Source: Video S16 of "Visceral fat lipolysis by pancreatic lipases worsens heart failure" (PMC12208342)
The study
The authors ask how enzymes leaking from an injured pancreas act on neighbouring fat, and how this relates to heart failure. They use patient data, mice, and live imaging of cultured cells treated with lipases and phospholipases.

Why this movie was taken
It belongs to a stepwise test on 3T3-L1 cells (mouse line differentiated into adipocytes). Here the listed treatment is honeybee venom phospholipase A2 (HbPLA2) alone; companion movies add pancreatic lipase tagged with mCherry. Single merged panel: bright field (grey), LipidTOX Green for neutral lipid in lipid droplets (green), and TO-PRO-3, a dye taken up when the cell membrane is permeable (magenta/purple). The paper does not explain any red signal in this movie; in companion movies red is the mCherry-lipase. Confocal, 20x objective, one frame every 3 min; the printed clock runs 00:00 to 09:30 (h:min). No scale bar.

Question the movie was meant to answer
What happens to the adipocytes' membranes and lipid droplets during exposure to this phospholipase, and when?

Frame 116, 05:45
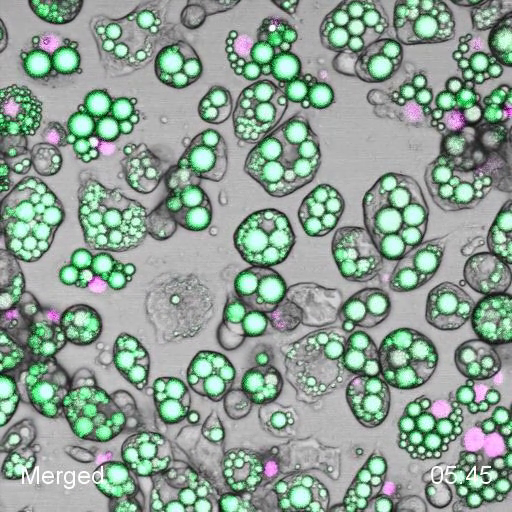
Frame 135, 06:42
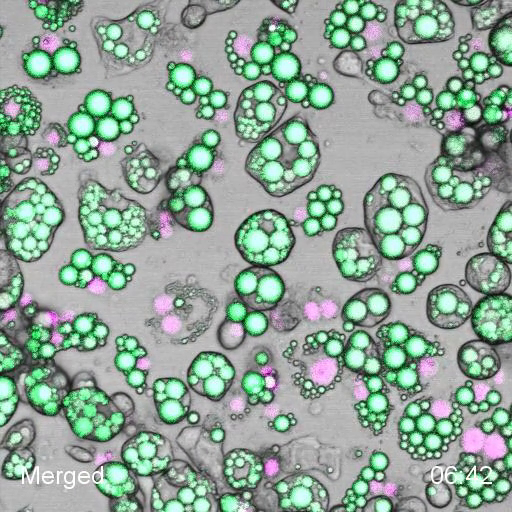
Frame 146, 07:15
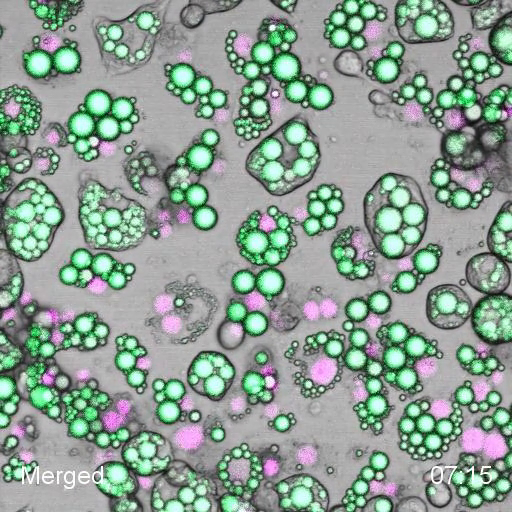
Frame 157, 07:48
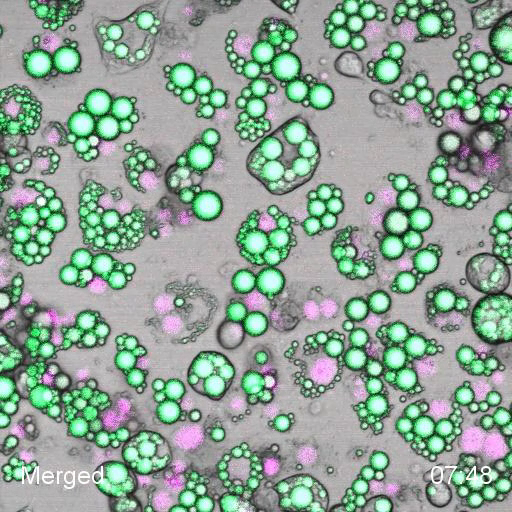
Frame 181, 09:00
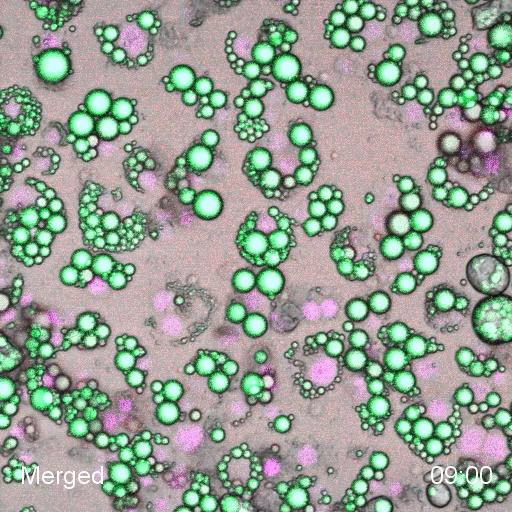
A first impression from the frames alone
A body with TO-PRO-3 signal inside its outline keeps a sharp edge for about two hours before collapsing. Seen: by 06:30 a TO-PRO-3 patch lies within the outline of this body, next to the droplets. The outline stays sharp and becomes rounder through 08:24, then is gone by 08:39, leaving a dark smear with TO-PRO-3 signal where the body had been. Most other cells lose their outline and fill the nucleus within minutes. Inference: dye permeability and mechanical collapse can be separated, for example by small lesions that pass dye while the cytosol, cortex or a resealed membrane keeps the shape. Alternatively it may be a large bleb or a sealed neighbour overlapping a dead nucleus. If real, the lysis described in the notes has an intermediate, leaky stage, and TO-PRO-3 and outline loss report different events.

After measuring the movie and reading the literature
Two overlapping cells burst at different times
What looked like one cell that let dye in two hours before it burst is best read as two overlapping cells: the fat-filled one burst first and its stained nucleus showed through its intact neighbour, which burst two hours later and only then lit up at a separate spot.

Limits first: this is one pair of cells in one field, with no z-stack, membrane dye or nuclear marker. Ownership of the two nuclei is inferred.

The reader saw a smooth, droplet-free body with TO-PRO-3 inside its outline for about two hours before it collapsed, and proposed a leaky stage before lysis. Apart from the rounding, the description holds. The one-cell reading does not.

Two outlines are visible before the dye arrives. From frame 1 the edge of the neighbouring droplet-bearing adipocyte crosses the upper part of the body. At frame 129 that edge disappears: bright-field change jumps to 24.3, against about 3-10 before. One frame later a compact patch lights up in the former overlap. The separate TO-PRO-3 movie of the same field gives the same step, 12.3 to 60.0. The body's rim does not change: depth 90-94 across the event and 86 at frame 169.

At frame 170 the body's edge breaks. At 171 a second, brighter patch appears at its centre. That site had read 0.28 +/- 0.80 for forty frames and then reads 60. Total fitted signal rises 4.5-fold, and a fit with signal kept at the old site beats a single spot. The simplest reading is that the body's own nucleus stayed unstained until its membrane failed.

Three measurements are less tidy. The separate channel rises slightly at the body's site after frame 130 (8.9 to 11.4), probably blur. At 171 the old patch is a shoulder, not a second peak. Its fitted amplitude does not fade afterwards, so smear shape may contribute.

Across the field, 63 of 76 strong dye onsets had the largest bright-field change of the later movie within one frame; 8 were earlier and 5 later. The five late ones were viewed: two droplet fusions and three changes in neighbours or debris, none a dye-positive cell holding its outline. Stages shorter than one 3-min frame are untested. The cause of rupture is also untested.

The paper reports dye uptake and membrane loss for populations, not the order within single cells. The nearest other paper opened times pre-lytic stages in pyroptotic macrophages (PMC6294780); no such stage is shown here. Figure S17 looks like this same field labelled with inactive mCherry-lipase, which may explain the late red haze.

Verdict: a real observation, with an overlap in projection mistaken for a leaky cell.

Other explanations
1. Leaky but intact single cell (about 2%). For: dye patch within a sharp outline for 2 h; small rise at the body's site in the separate channel. Against: onset follows the neighbour's outline loss by one frame; the site lit at collapse read merged baseline for 40 frames; 4.5-fold jump in signal at collapse.
2. One nucleus moved or came into focus at collapse (about 2%). For: the smear stretches towards the old site and no second peak is resolved. Against: shoulder at the old site and 4.5-fold gain; it leaves the neighbour's outline loss at 129 unexplained.
3. Anucleate bleb or vacuole (about 1%). For: smooth, clear, droplet-free. Against: strong new dye signal at its centre at collapse. It would not support a leaky stage either.
4. Export or splice artefact (under 1%). Against: same step at the same frame in two separately exported movies.

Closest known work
PMC12208342 (source, opened): same field; dye uptake with membrane loss as populations, not this pair.
PMC6294780 (nearest other paper, opened): single-cell pyroptosis in macrophages; Ca2+ entry precedes propidium iodide by 6-15 min and swelling precedes sudden rupture. Same: lysis ordered cell by cell with a DNA dye. Differs: gasdermin pores and a measured intermediate stage; none is found here.
PMC11368818 (search opening only): projection artefacts in widefield images of microbes; same caution, different system.
PMC10987646 (search opening only): NINJ1-driven rupture in ferroptosis; related topic only.
Left as new: nothing beyond the correction of this reading.

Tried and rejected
- First field-wide timing test (window 8 frames before to 6 after): 68 of 76 within one frame (89%, against 20% for random times), none later. The window could not see long delays, so it was rerun over frames 40-191: 63 within one frame, 8 earlier, 5 later. The 'none later' result does not stand as first stated; the 5 were inspected and none is a leaky intact cell.
- The 8 early cases of a check were shown as image strips; they sit in crowded areas where neighbours change first, but no cause was assigned case by case.
- The events are peaks in dye signal, not segmented cells; some may share a cell. The target itself is below the amplitude threshold and is not one of the 76.
- Merged-channel contours spread over green droplets, so patch shape was taken from mmc18.
- HeLa texture falls to a median 0.77 after dye onset (62 events); this gives no lag.

